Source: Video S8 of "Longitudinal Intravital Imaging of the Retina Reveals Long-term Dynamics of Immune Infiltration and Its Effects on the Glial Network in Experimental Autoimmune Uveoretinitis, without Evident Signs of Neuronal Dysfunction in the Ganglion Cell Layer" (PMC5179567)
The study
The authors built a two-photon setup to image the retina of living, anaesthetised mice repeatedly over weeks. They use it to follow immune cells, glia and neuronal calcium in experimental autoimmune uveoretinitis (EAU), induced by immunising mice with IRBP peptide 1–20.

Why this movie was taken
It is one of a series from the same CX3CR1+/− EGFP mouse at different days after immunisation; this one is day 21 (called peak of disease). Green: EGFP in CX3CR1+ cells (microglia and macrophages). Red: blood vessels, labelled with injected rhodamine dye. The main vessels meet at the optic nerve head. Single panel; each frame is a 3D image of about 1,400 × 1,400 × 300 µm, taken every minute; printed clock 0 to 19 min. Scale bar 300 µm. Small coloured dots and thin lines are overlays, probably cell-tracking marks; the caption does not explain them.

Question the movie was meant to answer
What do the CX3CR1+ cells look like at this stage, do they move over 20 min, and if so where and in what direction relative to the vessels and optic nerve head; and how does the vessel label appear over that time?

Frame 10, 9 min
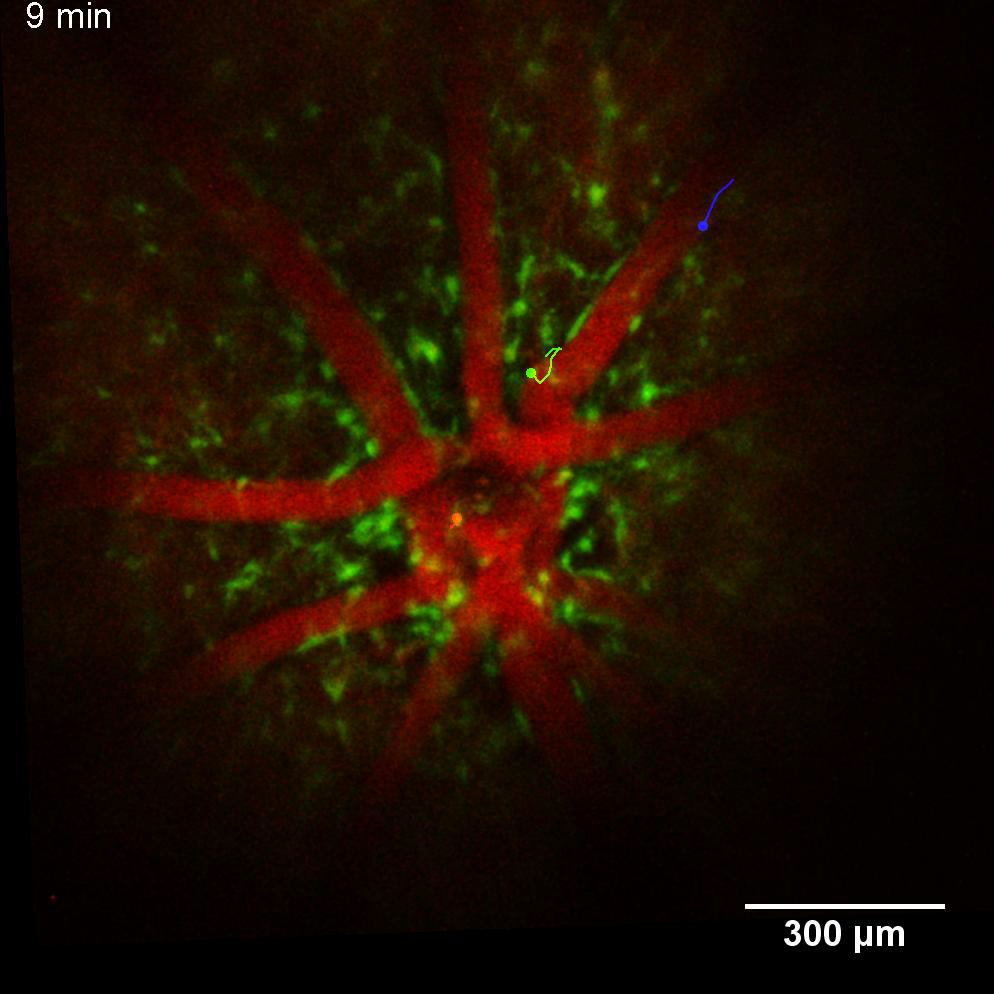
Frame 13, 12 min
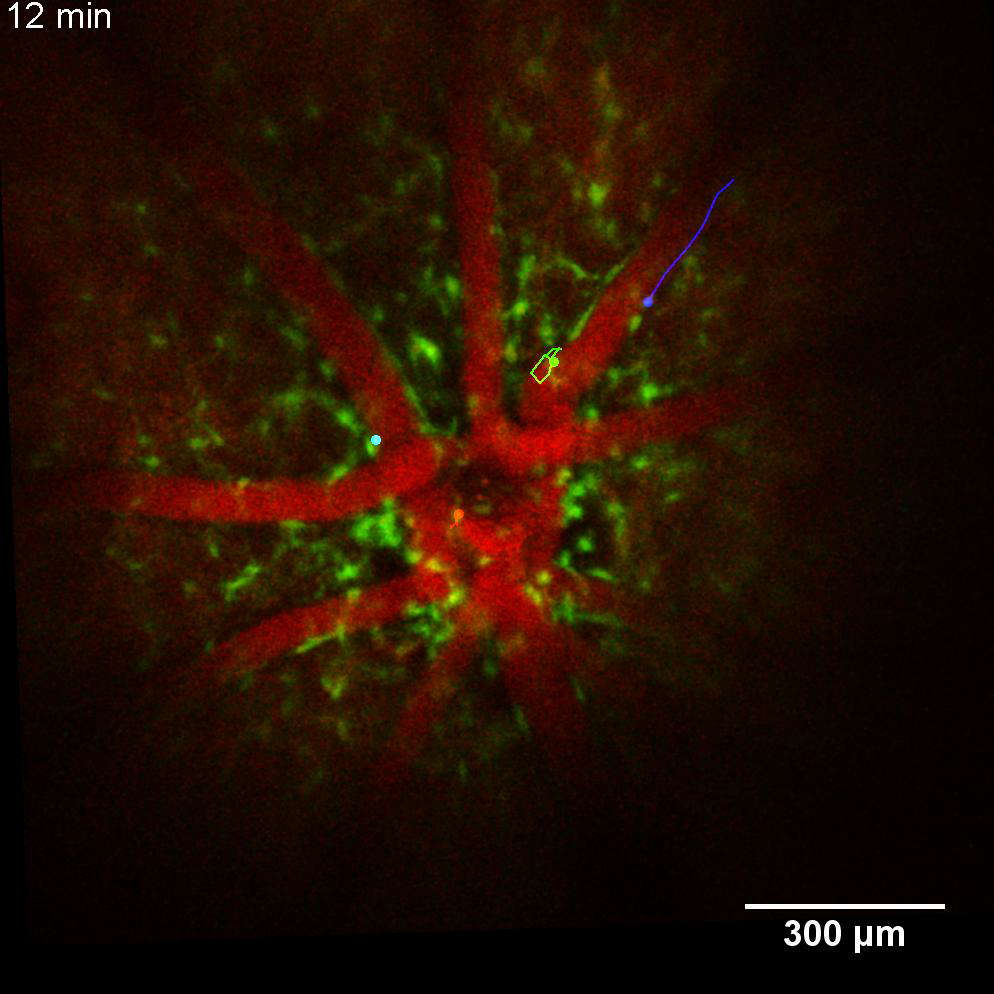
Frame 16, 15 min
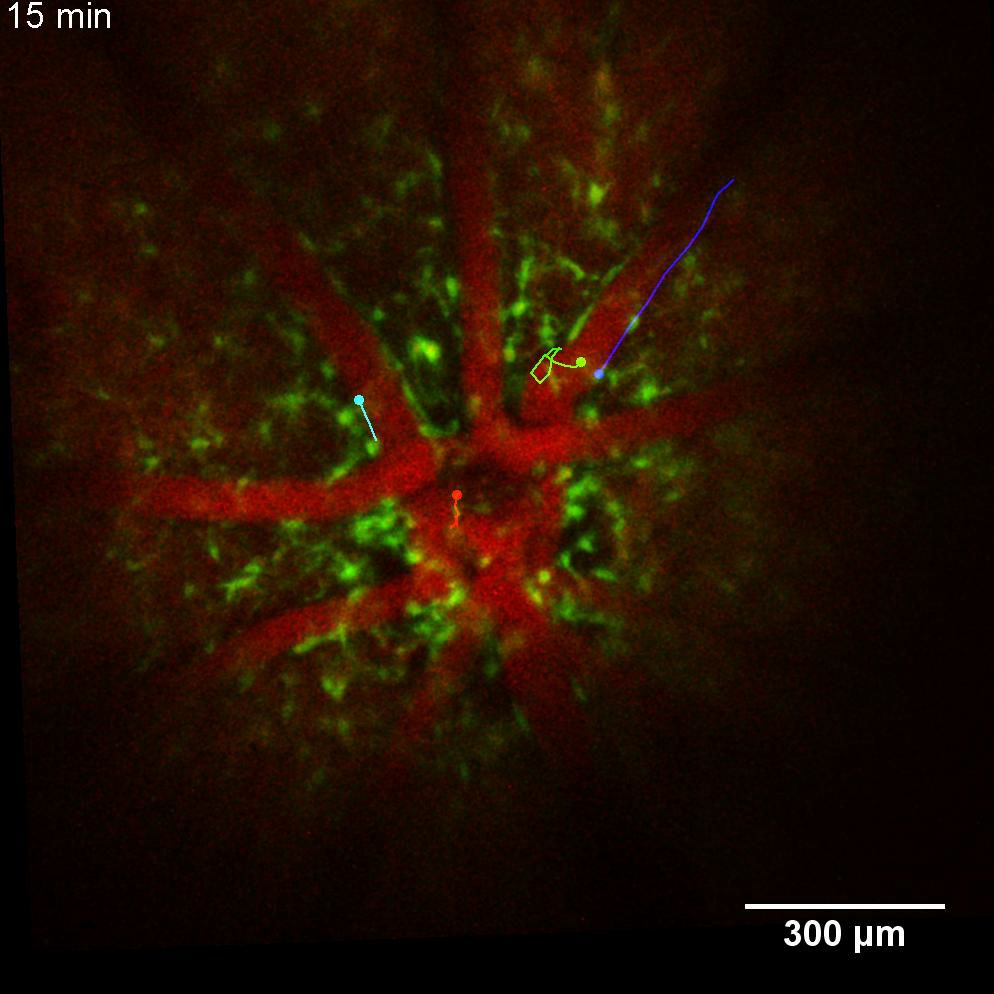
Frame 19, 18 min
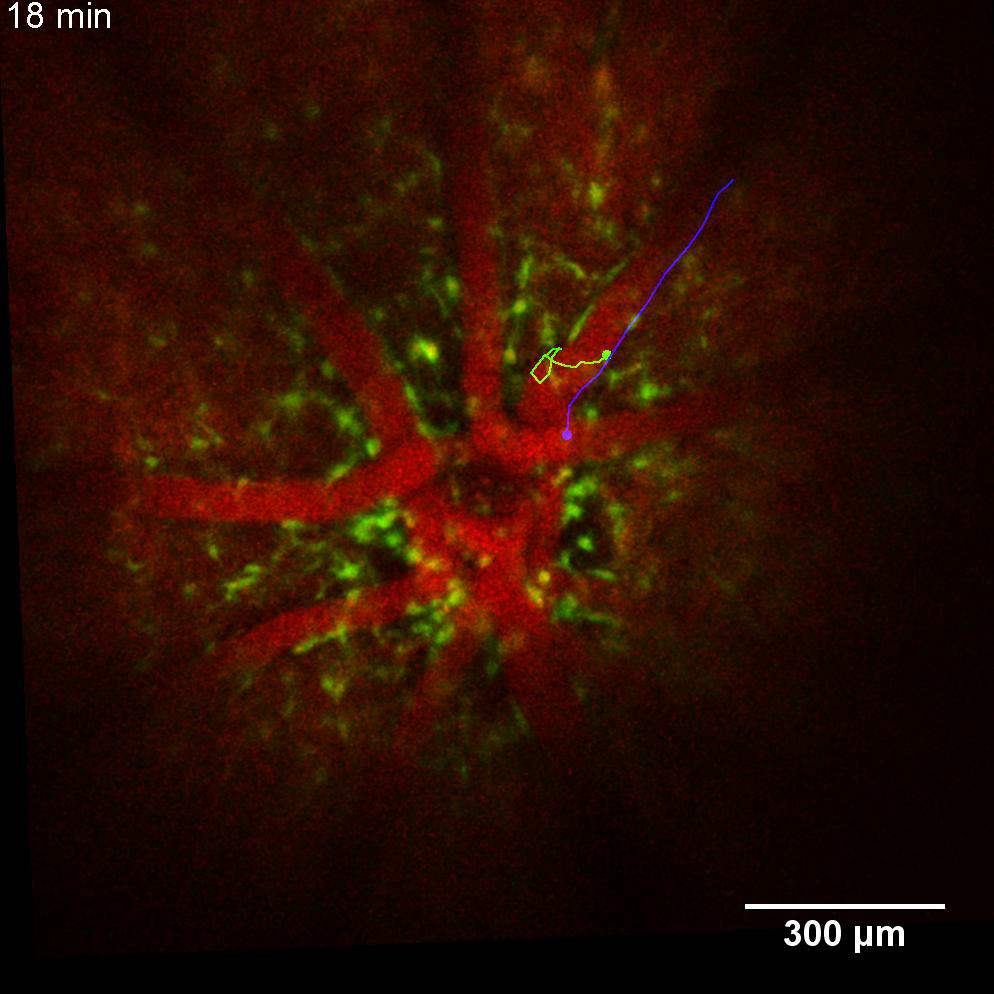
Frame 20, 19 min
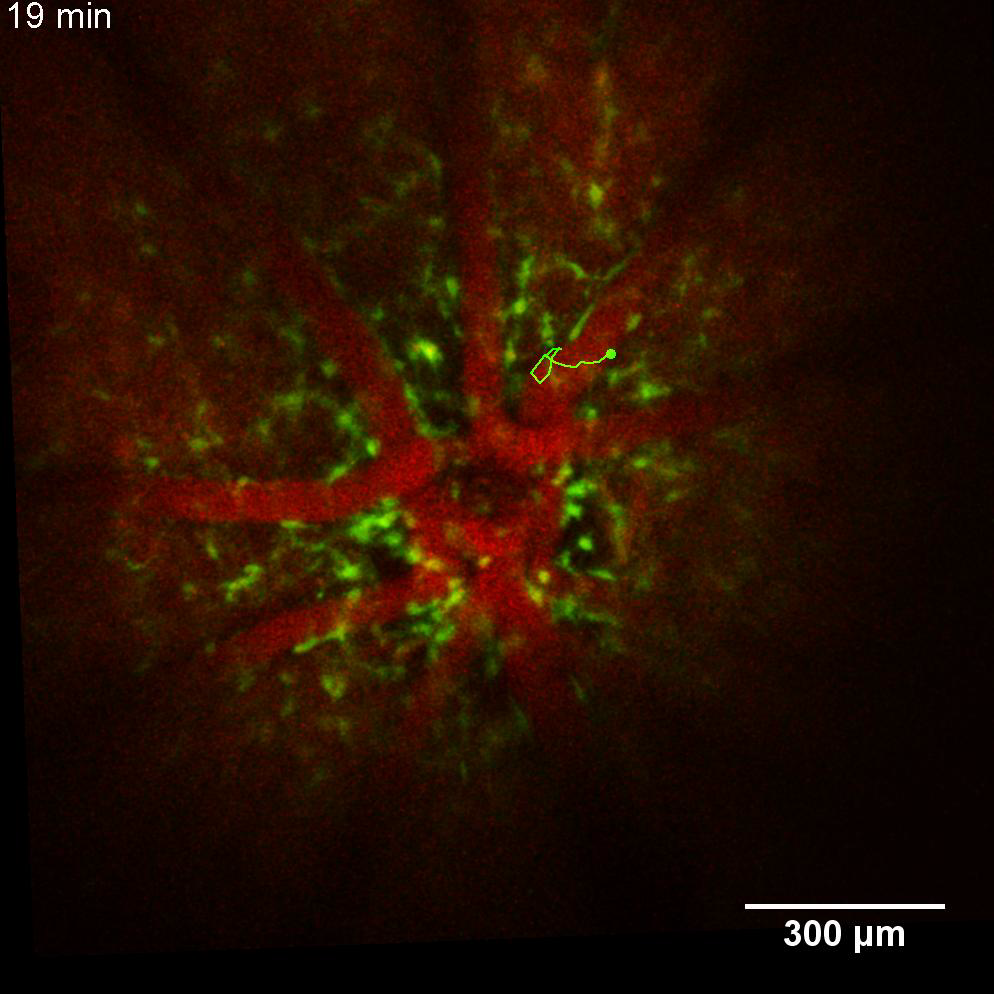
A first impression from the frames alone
One CX3CR1+ cell runs about 460 µm along a vessel to the optic nerve head. Seen: the track advances at about 30-55 µm/min from 7 to 18 min almost without reversal, and an elongated EGFP+ body lies under it from 11 to 17 min. It crosses obliquely over the vessel near the root, and new EGFP appears farther along the same line at 19 min. Almost all other EGFP+ cells stay put. This is too fast for a microglial soma and much slower than free blood flow. Inference: an infiltrating or patrolling leukocyte, guided by the wall, by venous flow toward the disc, or by a cue at the disc. Its entry point and side of the wall are unknown.

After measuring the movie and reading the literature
Immune cell runs along retinal vessel toward disc
In an inflamed mouse eye, one green immune cell (1 cell in 1 movie) really does travel several hundred micrometres along the edge of a large retinal vessel to the optic nerve head in about 11 minutes, but the source paper already shows this very cell and reports its speed.

The first reader saw a green CX3CR1+ cell run along the upper-right retinal vessel to the optic nerve head on day 21 of autoimmune uveoretinitis. What cannot be tested comes first: the movie is a flattened projection, so it cannot place the cell inside or outside the vessel, and artery, vein, flow direction and cell type are unknown.

The observation holds, for one cell in one movie. The drawn track runs from frame 8 to 19 over 463 µm, at a mean of 42 µm/min on the movie's scale bar, almost straight. A real EGFP body lies under it. In 11 of 13 positions the green signal is highest when the cell is due there; frames 14 and 15 fail because a static cell and another overlay share those sites. No displaced copy of the path, of 494, matched its signal. A search that did not use the blue dots found the same object at frames 11-15. Against the full length, the drawn line itself adds about 8 grey levels of green, so the faint start at frames 8-10 leans partly on the tracker; frames 11-19 are far above that.

The cell stays at the edge of the red lumen until the vessel root, as a cell on the vessel wall would. I favour the perivascular space, at about 0.6. The main rival is a monocyte crawling inside: its speed would suit arterial patrolling, about 36 µm/min, though reported paths are less straight.

The source paper already reports it. Figure 3C-D boxes this vessel and outlines this cell minute by minute; the legend gives 31 µm/min in the perivascular space. The text says displaced CX3CR1+ cells move only perivascularly and most move toward the optic nerve in EAU. The speed difference is calibration: Figure 3C's bar, matched by eye, gives about 32 µm/min. Figures S1 and S2 do not show the cell.

Guidance to the disc is not shown by one cell. Long inward overlay tracks appear in 2 of 3 other movies, none verifiable in EGFP, and outward tracks exist too. In Figure 3I, 8 of 14 arrows point inward; by eye the net falls to about zero without the two longest and reverses without three.

Verdict: a real single cell, correctly described and already plotted in the source. Its side of the wall and any population-level direction remain open.

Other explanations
(a) Luminal crawling monocyte or other CX3CR1+ leukocyte: 0.35. For: 32-42 µm/min resembles patrolling at 36 µm/min in carotid artery (9-19 µm/min basally in other beds); luminal CX3CR1-GFP crawling rises in EAE. Against: straightness 0.98 vs reported confinement ratios 0.10-0.63; the authors call it perivascular. Decisive test (depth, flow) cannot be run here.
(b) Different cells linked by the tracker: 0.03. Against: kymograph continuity, blind recovery f11-15, displaced-path null 0 of 494. Frames 8-10 lean on the tracker.
(c) Overlay bleeding into green: under 0.02 for f11-19. The bleed exists (about 8 levels) but is far below the cell's 33-109 over f11-18 and about 37 at f19; frame 20 has a spot and no blue dot. It may account for part of f8-10.
(d) Drift or focus: under 0.01; neighbours static.
(e) Free flow: excluded by speed (established knowledge); slow wall-attached transport falls under (a).

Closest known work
PMC5179567 (source, opened) is nearest: same cell, vessel, direction and perivascular reading; nothing is left as new except the scale-bar mismatch (42 vs 31 µm/min) and the untested side of the wall.
PMC5742122 (opened, passages): patrolling monocytes inside vessels, 7.5-36 µm/min; other organs, less straight paths.
PMC5332504 (opened, passages): CX3CR1-GFP monocytes crawl inside spinal cord vessels more in EAE; different tissue, luminal.
PMC7556865 (opened, passages): leukocyte rolling and crawling with and against flow in inflamed mouse retinal veins; LPS model, no disc-directed run in the passages read.
PMC11473146 (opened, keyword passages): retinal perivascular macrophages; keyword search gave no motility data.
PMC12541322 (abstract opening only): two-photon imaging of retinal microglia in diabetic mice.

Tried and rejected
Follower on the same flank, f13-18, about 20 µm/min: path score 27.1, above the null's 95th percentile (8.2) but below its 99th (30.3), and beside the overlay line and a static cell; not claimed. Early inward streak near the root, f2-9: merges with noisy static cells. Outward blind track f14-18: edge of the cyan overlay. My earlier statement that the drawn line leaves no green streak: corrected, it adds about 8 levels. The 31 vs 42 µm/min gap as biology: explained by differing scale bars, matched by eye.

